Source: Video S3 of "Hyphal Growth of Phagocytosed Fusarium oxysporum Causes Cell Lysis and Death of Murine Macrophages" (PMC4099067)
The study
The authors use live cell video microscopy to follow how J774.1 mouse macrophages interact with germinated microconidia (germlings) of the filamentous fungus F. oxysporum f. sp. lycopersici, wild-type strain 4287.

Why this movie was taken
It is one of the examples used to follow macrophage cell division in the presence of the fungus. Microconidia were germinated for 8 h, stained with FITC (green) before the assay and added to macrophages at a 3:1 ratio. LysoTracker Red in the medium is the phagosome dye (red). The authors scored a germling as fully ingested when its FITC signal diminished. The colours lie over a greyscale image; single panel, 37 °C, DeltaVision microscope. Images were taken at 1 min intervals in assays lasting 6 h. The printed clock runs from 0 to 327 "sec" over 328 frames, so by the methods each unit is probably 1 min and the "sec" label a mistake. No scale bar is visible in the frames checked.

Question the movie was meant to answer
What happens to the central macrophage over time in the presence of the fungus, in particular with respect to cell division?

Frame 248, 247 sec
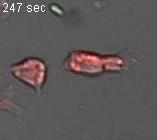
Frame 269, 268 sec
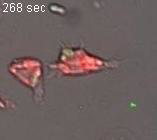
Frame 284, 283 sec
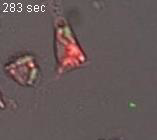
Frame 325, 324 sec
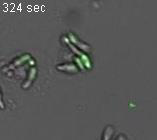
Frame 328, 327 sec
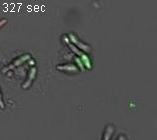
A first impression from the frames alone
Prey FITC brightens when acidity is lost, so FITC fading can be reversible and need not mean digestion. Seen: ingested fungus that had been dim becomes strongly FITC-positive as LysoTracker falls; in the larger daughter it more than doubles between clock 301 and 302 (earlier note) while fungus in the dead sister is unchanged at that moment. Known: fluorescein emission is quenched at acid pH. Inference: the scoring rule 'FITC diminished = fully ingested' really reports acidification, so prey in sealed but non-acidified phagosomes would be missed, and FITC returning could be miscounted as release.

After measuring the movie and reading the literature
Swallowed fungus glows again as acidity is lost
Green-labelled fungus that goes dark when a macrophage swallows it can light up again within a minute as the acid-marking dye around it fades; the source paper already mentions the return, and pH-sensitive dye chemistry probably explains it, though pH was not measured.

The test that would settle the mechanism is missing: no pH, phagosome-membrane or viability measurement exists in these movies.

What is seen is firm. When a macrophage swallows a FITC-labelled germling pair, box green falls from 25,500 to 4,796 in three frames while outside germlings stay stable. Later the label returns in 2 of 2 daughters. In the larger, green steps from 2,616 to 10,792 between frames 302 and 303 and stays there; the dead sister and outside debris do not brighten. At the brightest hypha red drops from 73 to 21. It is the only step in the parent field at that frame. In the smaller daughter the return is gradual, alongside red loss. Exposure, focus and display gain cannot explain a change confined to one cell.

S3 and S4 are crops of S1, so there are two independent fields. Both contain such steps: 26 in S1 and 5 in S2, not all from different cells. Red falls more over the brightening fungus than over the rest of its cell in 25 of 31 (medians 0.61 and 0.86). Six of 31 go the other way, and movement of the fungus can mimic the difference. S2 alone was inconclusive against sham sites, and the S1 spatial sham is wide.

The return is not the same event as host collapse. One fungus in the larger daughter is green by frames 266-269, about 35 frames before the main step, with the cell red and motile. By eye the host is still red after 16 of 31 steps, while in others red collapses at once. Among those 16, red falls more over the fungus in 12 and not in 4. That fits failure of single phagosomes, but 'alive' and 'ruptured' are inferences.

The best explanation is reversible acid quenching of fluorescein (established chemistry), about 80% likely. The reader's consequences for scoring are untested: no missed non-acid prey and no miscounted release was found. The paper uses fading to mean 'inside', not 'digested'.

The observation is in the source: FITC 'became visible again' upon rupture and lysis, pictured in Figure 1E-F. All six figures were opened; Figures 2, 4 and 5 do not plot it. The nearest mechanism, in Candida, is measured with ratiometric FITC and viability controls: hyphal growth makes phagosomes leak, then rupture, without host lysis. A LysoTracker/FITC ratio with bafilomycin is also published. What is left is a timing refinement for Fusarium, so interest is low.

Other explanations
1. Focus, exposure or display gain: under 3% for frame 303 (sister and debris do not brighten); does explain S1 218 and S2 40/93. Focus loss may also affect S2 frame 251, where the fungus was green before, dim, then green again.
2. Green unmasked by falling red, or compression: about 5%. The overlay is additive, G-B is not pushed below zero in strongly red pixels, and green returns in S2 while much red remains.
3. Hyphae moving or settling into focus: about 15% as a contributor. Grey contrast changes at 302-306, and displacement also lowers red over the fungus relative to the rest, so it inflates the 25 of 31.
4. Newly captured bright germling: rejected for 303; unlikely at 266, where the one nearby free germling is still outside.
5. Fungal alkalinisation instead of rupture: not separable; the one-frame step favours a breach (inference).
6. Digestion or bleaching as sole cause of the fade: rejected by the return.

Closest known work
Nearest mechanism: PMC6134096 (passages opened; C. albicans in RAW cells). Ratiometric FITC shows alkalinisation with hyphal growth, transient pH flashes then rupture, with macrophages largely PI-negative. Same: phagosome failure can precede host lysis. Differs: fungus, ratiometric pH, leak dye and PI controls.
Nearest observation: PMC4099067 (source, opened): reports the FITC return itself, tied to lysis.
PMC3953444 (passages opened): LysoTracker/FITC ratio as a pH reading with the bafilomycin arm the reader proposes; differs in fungus and proposed fungal neutralisation.
PMC3305454 and PMC4238376 (passages opened): same FITC staining; no quenching discussion matched. PMC9589029 and PMC4363425 (word search only): nothing on FITC quenching. PMC6199499: abstract seen in search only.
Left as new: only single-event timing in F. oxysporum, with no pH measurement.

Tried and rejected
S3 and S4 as independent repeats (crops of S1). Pooling every abrupt step (global jumps at S1 218, S2 40 and 93). S2 red statistic alone: 5 events, median 0.79, spatial sham 0.54, temporal sham 1.07, so inconclusive. S1 spatial sham is broad (10th to 90th percentile 0.42-1.43), so single events prove little. A universal rule that green returns only at lysis, or always before it: both contradicted (16 of 31 still red, S1 175, 195, 243 and 303 collapse).

